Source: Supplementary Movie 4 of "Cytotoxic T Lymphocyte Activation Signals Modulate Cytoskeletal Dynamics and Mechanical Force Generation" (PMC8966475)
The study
The authors activate naive CD8+ T cells from OT-I mice in vitro for three days, either with peptide-MHC and B7-1 co-stimulation (two signals, 2SI) or with the same plus the cytokine IL-12 (three signals, 3SI). They then film the resulting cytotoxic T lymphocytes (CTLs) on a stimulatory surface and test whether IL-12 affects the cytoskeleton and force generation at the contact, which models the immune synapse.

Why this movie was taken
It is part of the microtubule experiments. Live CTLs express EGFP-EB3 (white on black), which binds the ends of growing microtubules. One 2SI cell (left) and one 3SI cell (right) are on glass coated with anti-CD3 antibody and imaged by TIRF microscopy, which shows the region close to the glass. Frames are 1 s apart; the printed clock runs from 0 to 300 s. Whether 0 s is first contact or a later stage of spreading is not stated. Scale bar 5 µm.

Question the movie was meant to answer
How do growing microtubule ends move and distribute at the contact over time, and does this differ between 2SI and 3SI cells?

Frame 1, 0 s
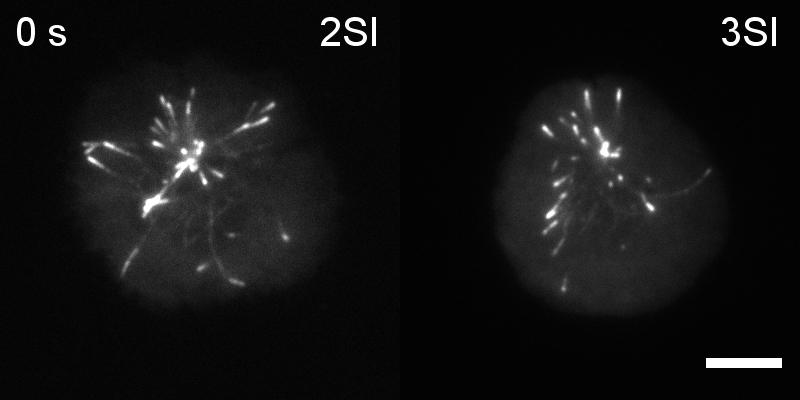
A CTL kills by docking its centrosome against the contact with its target, so that microtubules can carry lytic granules there by dynein. Microtubules usually grow outward from the centrosome, and EGFP-EB3 binds the freshly added, not yet fully hydrolysed tubulin at their plus ends. Each comet is therefore an end that is growing, or was within the last few seconds; shrinking ends lose it. Here anti-CD3 replaces the target and triggers the T cell receptor alone, so the comparison asks whether earlier IL-12 exposure changes how microtubules grow and explore this contact.

Both CTLs have already spread into broad, roughly round contacts about 15 µm or more across, and each holds a bright focus from which comets fan out, blunt end outward and tail trailing back. That focus is probably the centrosome, already close enough to the membrane for TIRF to excite it, so polarization seems well advanced. It lies off-centre in both cells, more clearly in the 3SI cell. Faint EB3 along curved lattices shows that some microtubules bend beneath the membrane, one reaching the 3SI margin. The 2SI cell has a second dense cluster joined to the focus, perhaps bundled microtubules with several ends together. One still frame cannot give speed or establish an IL-12 effect.

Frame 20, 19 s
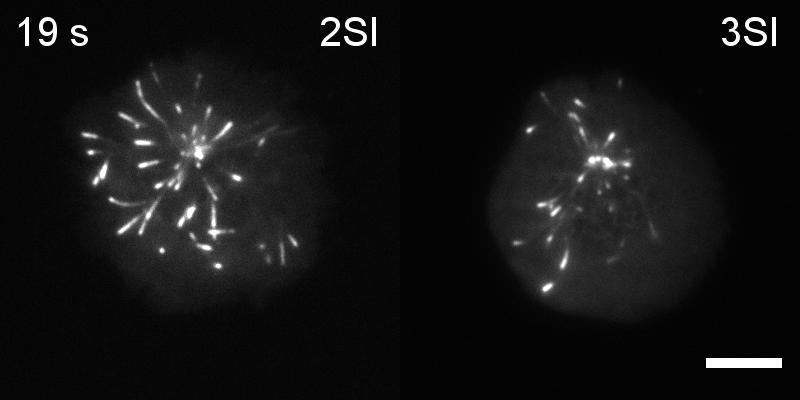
Both CTLs keep renewing their microtubule arrays: new ends emerge around the focus, grow toward the edge and lose EB3. This continuous emergence strengthens the case that the focus is the centrosome, which stays roughly in place.

In the 2SI cell, the second dense cluster opens into several diverging comets that advance about 2 µm in 19 s. That is roughly 0.1 µm/s, slower than the 0.3 µm/s taken from activated Jurkat T cells lacking a growth-limiting kinesin (PMC7817182), although conditions may differ. The cluster was therefore a group of neighbouring microtubules, not a second organizing centre. On the far side of the focus, comets follow one another along the path of the earlier curved microtubule, perhaps guided by it. One end instead grows sideways across this path, so some microtubules bend rather than run straight outward.

In the 3SI cell, ends continue to reach the margin on one side, while the curved microtubule on the opposite side loses its EB3 by 6 s and the comet nearest it fades later. These ends paused, began shrinking or left the TIRF layer. The 2SI cell now shows more comets spread more widely, but one pair cannot establish an IL-12 effect.

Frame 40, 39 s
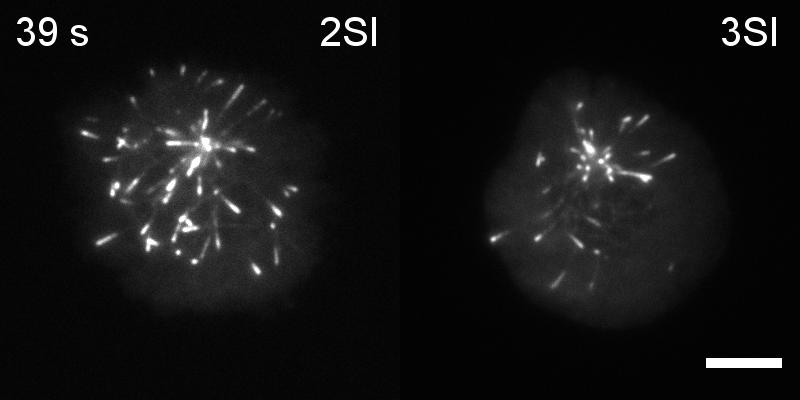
Microtubule growth keeps sampling new sectors of both contacts, with a changing set of ends rather than fixed tracks.

In the 3SI cell, comets now extend into the sparsely filled side next to the focus. One advances about 1.8 µm in 13 s (0.14 µm/s), similar to the earlier 2SI growth. On the opposite side, one end loses its EB3 at the margin by 29 s while another arrives at the margin elsewhere. The far side beyond the centre stays nearly empty, so these microtubules may grow above the TIRF layer or rarely enter it.

The 2SI cell fills more of its periphery, including a row of ends at the margin nearest the focus. The sideways-growing end slows beside two diverging comets, perhaps because neighbouring microtubules or cortical actin obstruct it.

The 2SI focus shifts by about 0.8 µm, so it is less stationary than I said. Dynein pulling from the cortex could move the centrosome, but newly emerging comets could also shift the brightest point.

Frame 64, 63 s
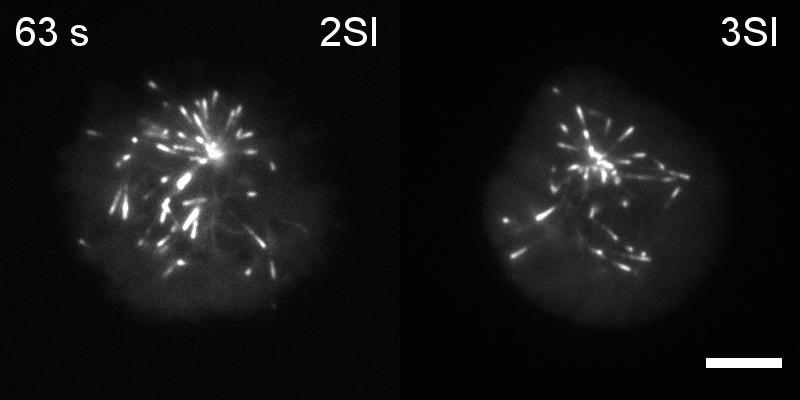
The 2SI cell draws back the margin nearest its focus by about 1.2 µm, and the row of growing ends there loses EB3 as it goes. Retraction may stop those microtubules or carry them out of the TIRF layer; the movie cannot say which comes first. A denser fan meanwhile emerges around the focus, so growth has restarted nearer the centre, through nucleation or rescue of shrinking microtubules, which EB3 cannot distinguish. One end persists throughout, advancing about 2.9 µm in 24 s (0.12 µm/s), so turnover is not synchronous.

The 2SI focus shifts another 0.6 µm or so. With bright comets crowded around it, true centrosome movement remains uncertain.

The 3SI cell, whose nearest margin recedes much less, now sends microtubules into its sparsely occupied far side, not mainly by straight growth from the centrosome but by bending. Several ends travel sideways along a shallow arc beyond the focus. Another appears on the far side by about 49 s and advances obliquely back toward the margin beside the focus, at about 0.17 µm/s. These ends probably follow the curved cortex or existing microtubules, so my suggestion that microtubules rarely enter this region weakens.

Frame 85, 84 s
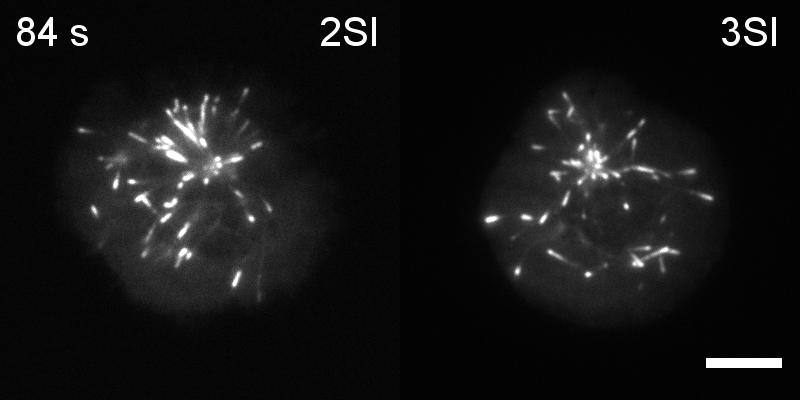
The 2SI centrosome is probably moving about 1 µm inward, away from the nearest margin. The focus and its surrounding haze shift together mostly by 70 s, then settle even as the bright comets move outward and leave only small puncta there. Comet crowding alone therefore explains this less well. Dynein pulling on cortically anchored microtubules is one possible cause; microtubule pushing at the margin is another.

Growth is also intermittent. On the 2SI far side, one end stays a nearly fixed dot until about 77 s, then elongates and advances roughly 0.1 µm/s. It either resumed growth or arrived from above and turned along the membrane. Its neighbour stops near the margin and loses EB3.

In the 3SI cell, the focus barely moves. One end bends along the cell edge at about 0.09 µm/s, another slows at the opposite margin with further comets lined up behind it, and the far-side ends now form a crossing cluster. Microtubules thus keep redirecting there. These remain single-cell differences.

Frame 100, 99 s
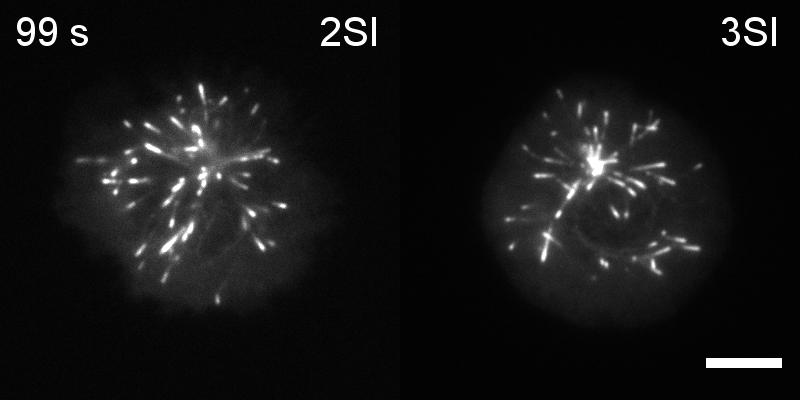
Both CTLs keep exchanging microtubule ends, and growth slows or stops where ends meet the margin. In the 2SI cell, the far-side end advances at about 0.18 µm/s until 89 s, then slows to about 0.08 µm/s and dims as it nears the edge. In the 3SI cell, one end reaches the margin by 89 s and loses EB3 by 99 s. Membrane resistance or cortical factors could cause this, though ends may also leave the TIRF layer.

The dense 2SI fan disperses, and new ends populate the previously sparse side. Its bright puncta clear away while the central haze roughly persists, consistent with a centrosome that has largely settled.

In the 3SI cell, fresh comets crowd the focus, and others line up along one curved path, suggesting bundled or guided growth. Far-side ends still skirt a dark oval edged by faint curved EB3, probably microtubules bending around the nucleus or another large organelle.

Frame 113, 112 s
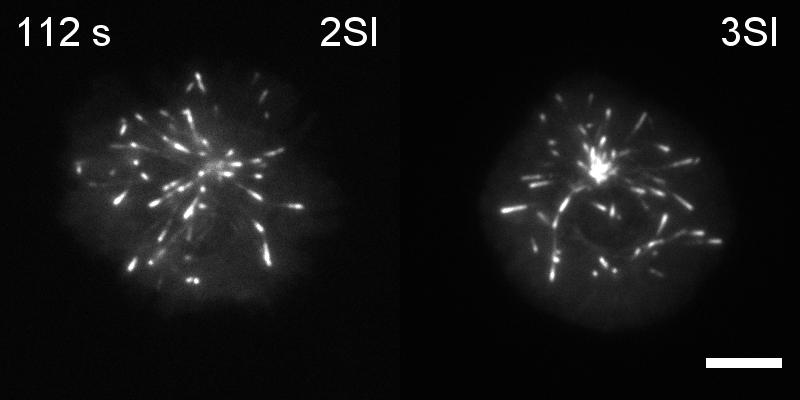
Growing ends increasingly follow one another along shared paths, so existing microtubules or the cortex probably guide later ones. In the 3SI cell, comets line up along two arcs flanking the dark oval, led by ends advancing at about 0.1 µm/s. One end leaves the far-side arc and grows back toward the focus side, while another stops short of the margin and loses EB3. Short comets also appear within the oval, so whatever lies above leaves some room for microtubules. A fresh end heads for the nearby margin at about 0.16 µm/s.

The 2SI cell re-extends the margin nearest its focus by about 0.6 µm after the earlier retraction, and growing ends reach about 0.9 µm farther that way. Growth there thus moves out with the contact, though which leads is unclear. Elsewhere in this cell, two neighbouring ends converge into one line, consistent with bundling. The far-side end loses EB3 by 103 s. Nearby, round, almost tailless dots appear from about 106 s and hardly advance: ends descending steeply or paused. New puncta again surround the focus, suggesting another round of growth there.

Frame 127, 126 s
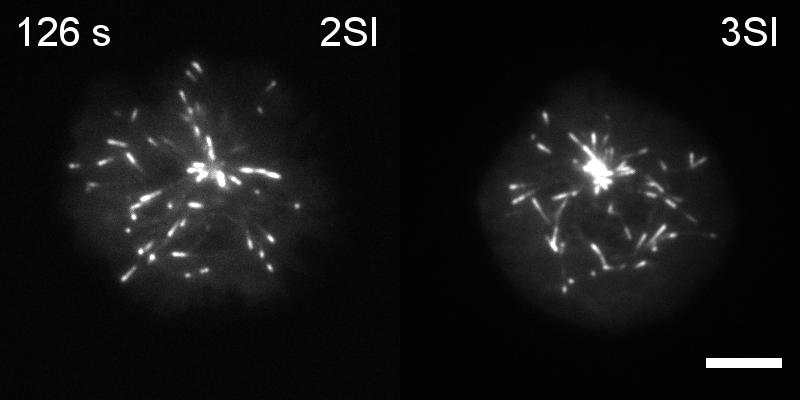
Both centrosomes are releasing a new burst of growth while older ends stall in the periphery. The 3SI focus shows it most: short comets crowd together until its steadily bright core covers about 3 µm², roughly twice its area around 75 s. More nucleation, or a centrosome closer to the membrane, would both do this, and saturation hides the detail.

In the 2SI cell, the hazy focus becomes ringed by bright, stubby comets by 117 s, and successive ends then leave in two files: one toward the nearest margin, which has re-extended further, the other sideways, led by an end moving at about 0.1 µm/s. The sideways file forms as neighbouring comets merge into one line, again suggesting bundling or a shared guide. Farther out, one end fades into a broken streak, and another creeps at only about 0.03 µm/s. The tailless dots persist until about 124 s, then dim. A steeply descending end would cross the TIRF layer in a second or two, so stalled or very slow growth now seems likelier.

Elsewhere in the 3SI cell, the arc's leading end slows after 121 s and shrinks to a faint dot. Behind it, two microtubules converge in a V, while other ends curve around the far side of the oval.

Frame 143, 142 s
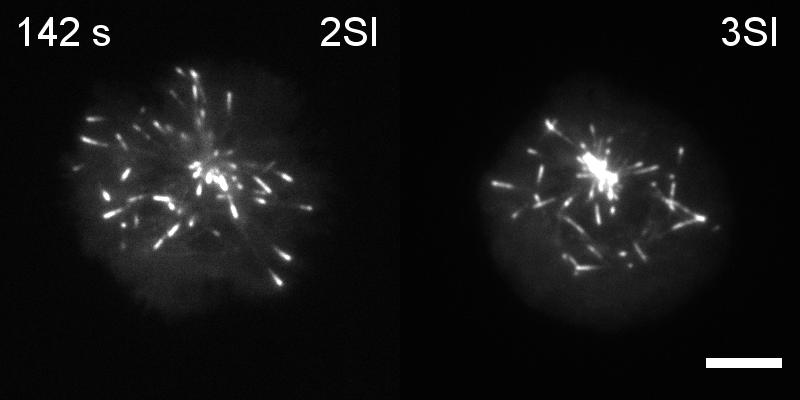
Microtubules in the 3SI cell increasingly meet near the contact's edge and around the dark oval, while the focus behind them keeps enlarging. One end growing out from the centrosome covers about 1.6 µm in 12 s (0.13 µm/s), then stalls where it joins another end near the closest margin. Beside the oval, two ends converge from different sides and the meeting point advances outward at about 0.1 µm/s, so both keep growing. One end cuts across a side of the oval, back toward the focus side, at about 0.15 µm/s, so the oval does not block every microtubule. Beyond it, an end sweeping around at about 0.11 µm/s approaches one coming down the opposite arc. Crossing, steering along neighbours or a shared cortical site could explain these meetings. The outermost far-side band stays nearly empty.

In the 2SI cell, both files break up: comets toward the nearest margin thin out, and the sideways leader slows to about 0.04 µm/s. These were therefore temporary alignments of ends. Fresh comets fan from the focus toward the far side, one at about 0.1 µm/s, while two others advance toward the margin ahead of it and several older peripheral ends lose EB3. Growth is being redistributed, with similar speeds in both cells.

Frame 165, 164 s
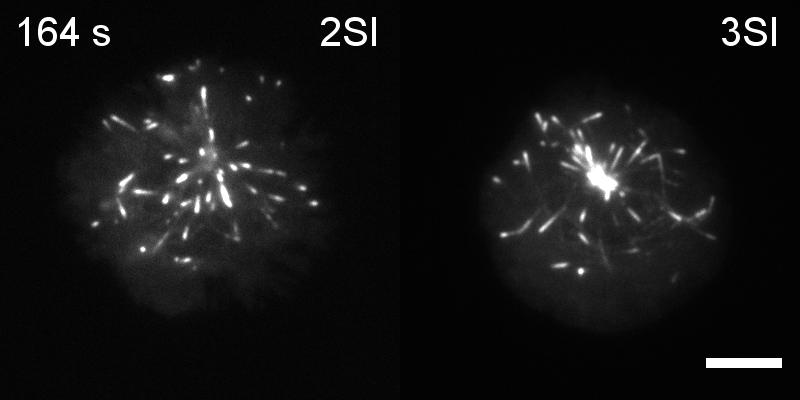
In the 3SI cell, microtubule meetings prove mostly to be crossings. The two ends beside the oval grow past each other into a clear X by about 153 s. One arm then curves along the margin and the other nears the edge farther round, both slowing. The ends that met at the closest margin also separate by 146 s, so a shared cortical anchor now looks less likely. Another end appears to grow straight from the centrosome through the oval at roughly 0.1 µm/s, so the oval is a leaky barrier.

The 2SI cell pulls in a notch of its far margin, locally by about 0.7 µm here and 1.6 µm since 99 s, and the two far-side leaders lose EB3 by 153 s. Retraction may end or lift them, but the order is unclear. Its focus moves back toward the nearest margin by about 1 µm, so the earlier inward shift did not last. An end leaves the focus for that margin at about 0.2 µm/s. Beside it, a comet shortens to a round, stationary dot by 157 s, supporting stalled growth. One dot stays put for about 18 s, longer than EB usually persists on a stopped end, so slow growth against the membrane is possible. Another appears without a track and later stretches sideways, perhaps an end arriving from above. Similar dots form in the 3SI far side, whose outermost band remains sparse.

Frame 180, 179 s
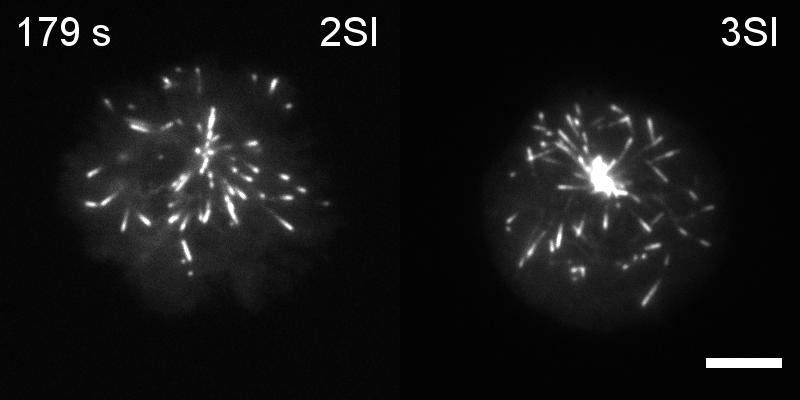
Some stalled microtubule ends can resume growing. In the 2SI cell, a far-side end creeps at about 0.02 µm/s for 10 s, shortening nearly to a dot, then elongates after 174 s and advances at about 0.2 µm/s. EB3 never disappears, so very slow growth fits better than a full stop, although tilting into the TIRF layer could contribute. Another possibility is that the shaft keeps growing and buckles while its end stays put, as about 41% of ends reaching the periphery do in activated Jurkat cells (PMC7817182). The earlier long-lived dot instead loses EB3 by 169 s. Nearby, converging ends cross and splay toward the margin. New puncta crowd the 2SI focus, and one end follows another's path toward the nearest margin as that leader slows and fades.

In the 3SI cell, an end enters the outermost far-side band at about 0.2 µm/s until 175 s, then slows about 1 µm from the edge. The band is therefore accessible, merely rarely visited. The X's arms break up and dim, several short ends now advance around the oval, and a dot becomes a small cluster of stalled ends. Slowing and renewed growth occur in both cells.

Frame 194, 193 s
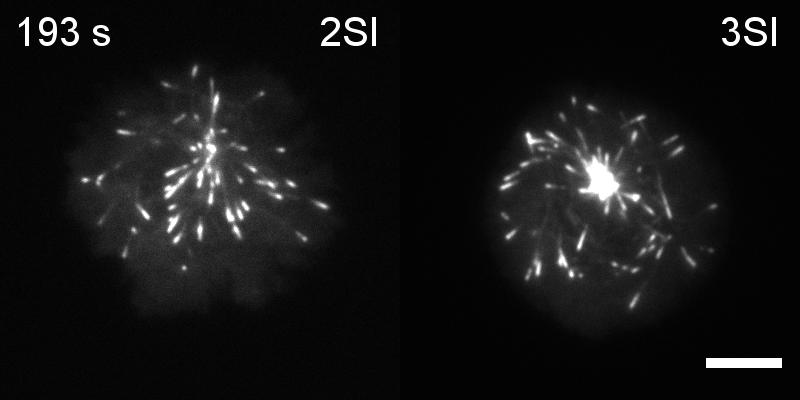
Resumed growth can be brief. In the 2SI cell, the far-side end that had restarted advances only a few tenths of a micrometre more, stalls by about 184 s and loses EB3 by 191 s. Behind it, two neighbouring ends creep outward together at about 0.06 µm/s, perhaps against shared resistance from actin or an organelle. The border beyond them stays nearly empty while it is still dim and its notch only begins to refill, so a thin or lifted contact may limit growth, or hide it, there. Elsewhere, one bright comet resolves into two parallel streaks that fade before another comet appears along the same course, consistent with bundling. A different end grows at about 0.15 µm/s, then dims.

Fresh comets crowd the 3SI focus, and several parallel ends approach one side margin. Another end runs alongside the opposite edge at about 0.15 µm/s, toward a cluster of short comets beside the oval. The end in the far-side band shortens but creeps obliquely at about 0.06 µm/s, probably growing slowly, though the whole microtubule could be sliding.

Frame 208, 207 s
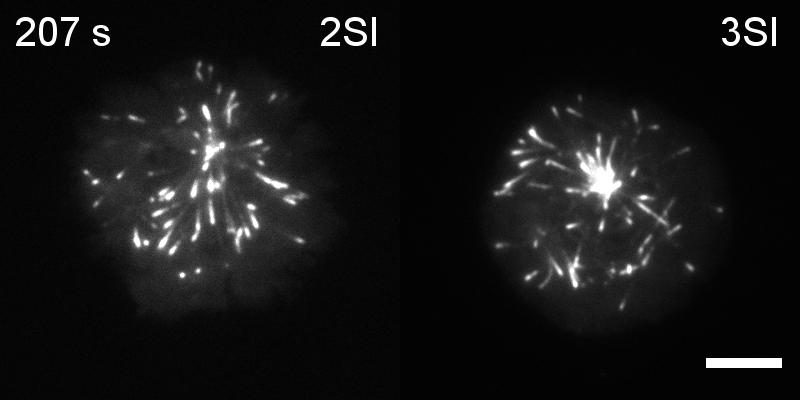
Microtubules in the 3SI cell are leaving the centrosome in a fresh burst, while those ahead keep crossing around the oval. The crowded focus opens into distinct rays, mainly toward the nearest margin, without moving appreciably. On one side, an end growing out from the centrosome meets another running along the edge, forming a corner by 200 s and then a cross by 207 s, so this meeting too is not a lasting shared anchor. The far-side band's end keeps creeping at about 0.05 µm/s, but dims.

In the 2SI cell, an end leaves the centrosome at about 0.12 µm/s behind one that slows to roughly 0.07 µm/s and fades. On the far side, a solitary dot becomes two by 198 s. One seems to shift sideways until about 202 s, then both hardly advance. A second end probably arrived, perhaps from above, and stalled under similar resistance, though which dot is new is uncertain. Growth still rarely goes beyond them.

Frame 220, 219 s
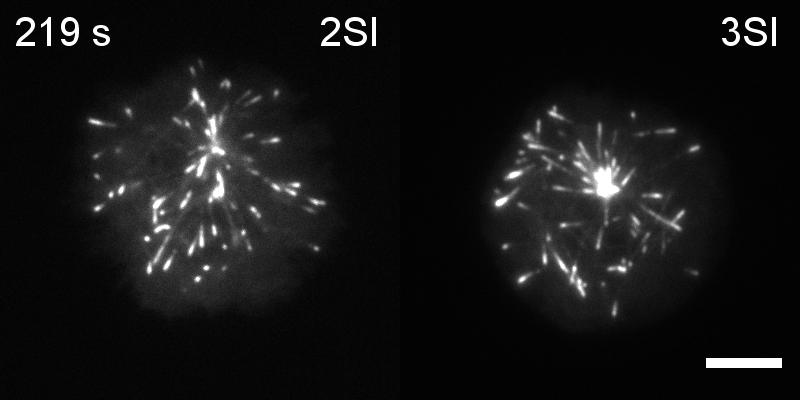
Both CTLs continue to turn over microtubule ends, and the 2SI cell shows that resistance to growth is very local. One stalled dot on its far side hardly moves for the whole interval, yet an end beside it grows past at about 0.2 µm/s until 215 s. That end then slows and converges with a second into one long streak. A broad barrier therefore explains this dot poorly; the state of the individual end, or a small obstacle, fits better. Nearby, another end turns sharply toward the far margin at about 0.1 µm/s, so steering can be abrupt. The outermost far-side dots dim, and one appears slightly farther out at 215 s: a new arrival or a brief advance. The 2SI focus opens into separate rays without shifting.

In the 3SI cell, an end again grows straight from the centrosome into the oval at roughly 0.1 µm/s, while comets along one flanking arc thin out. The far-side band's end still creeps at about 0.06 µm/s and brightens again, so its dimming was not the end of growth. A lateral margin end loses EB3.

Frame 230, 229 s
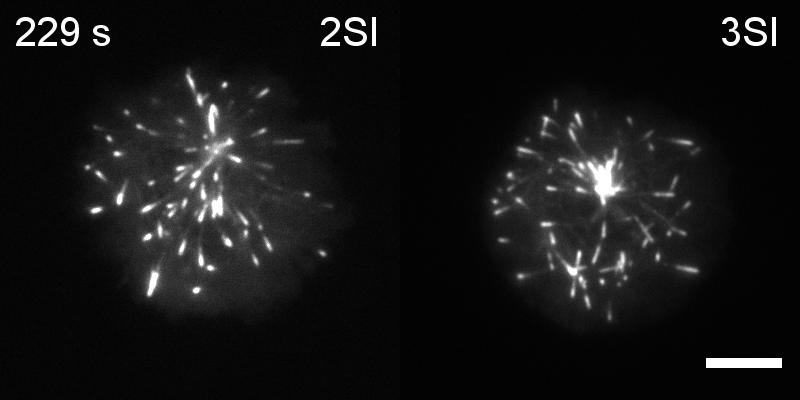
Neighbouring microtubules in the 2SI cell now advance together into ground where single ends had stalled. The two far-side ends draw into a V and by 224 s merge into one thick, bright tip. It moves about 1.5 µm outward over the interval (0.15 µm/s overall), entering the far-side border that earlier looked sparse. That border is therefore accessible here too. Bundling may stiffen the microtubules against resistance, though the ends may simply share a path. A nearby dot disappears and another turns up by 226 s without a track, then stays put, fitting an end that arrives from above and stalls. The sideways file loses most of its EB3, while an end closer to the focus grows toward that side at about 0.15 µm/s.

In the 3SI cell, ends around the oval cross into a star, and the end growing through the oval bends as it slows to roughly 0.07 µm/s. Comets at one side margin shrink to puncta while fresh rays leave the focus, so growth again restarts centrally. The far-side band's end still creeps outward.

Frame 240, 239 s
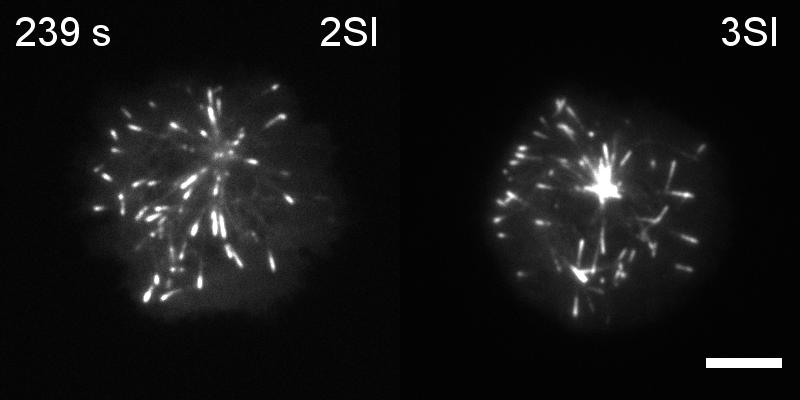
The 2SI centrosome probably shifts sideways by about 0.5 µm while the margin nearest it draws back by a similar amount and the contact as a whole creeps the same sideways way. The focus may therefore be carried with the contact, though microtubule forces could also move it.

In the same cell, one apparently stalled tip lay end-on to the membrane and now grows along it. The solitary dot near the far margin stretches into a comet from 231 s and runs sideways at about 0.3 µm/s until 234 s, then slows and dims beside the thick bundled tip. That burst exceeds most growth here, so the microtubule probably also swung into the membrane plane. This supports arrival from above for this dot, whereas two others nearby simply lose EB3 by 236 s. The thick tip slows to about 0.04 µm/s and separates into a leader and a lagging dot, so the pairing neither lasted nor prevented stalling. A bright cluster closer to the focus also resolves into two parallel ends, while others continue outward at about 0.14 µm/s.

In the 3SI cell, the far-side band's long-lived end loses most of its EB3 as another advances toward the band at about 0.09 µm/s. Several ends converge at the margin nearest the focus, which stays crowded and nearly stationary.

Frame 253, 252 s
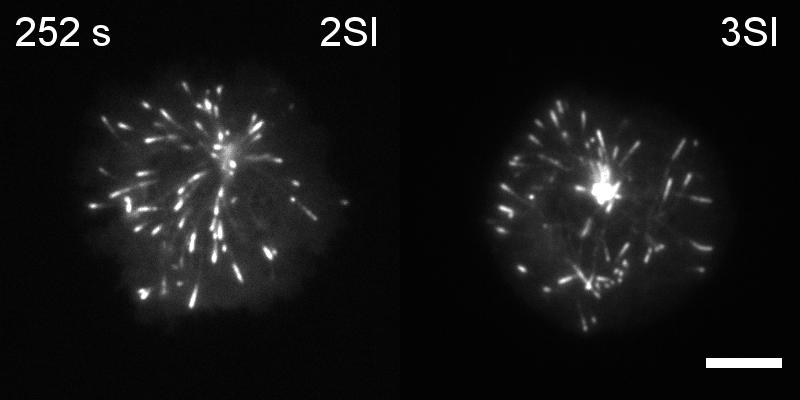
Stalled ends can stop for good or resume growth, even when they are close neighbours. On the 2SI far side, the former thick tip halts by about 246 s and resolves into two adjoining dots. Its lagging companion veers sideways and dims, so it was a separate microtubule. An end nearby hardly advances until about 244 s, then grows into the sparse border at roughly 0.15 µm/s, again favouring differences between individual ends over a broad barrier. Two others converge as they slow, while a lateral end extends at about 0.16 µm/s.

Around the 2SI centrosome, stubby comets and haze brighten together by 250 s, suggesting renewed growth, perhaps with the centrosome slightly closer to the membrane.

In the 3SI cell, the new far-side-band end creeps almost to the edge and dims, and a second end appears beside it by 248 s. The bright star near the oval thins as its ends separate, while one end advances along the lateral margin at about 0.12 µm/s. Both cells still combine stalling, crossing and regrowth.

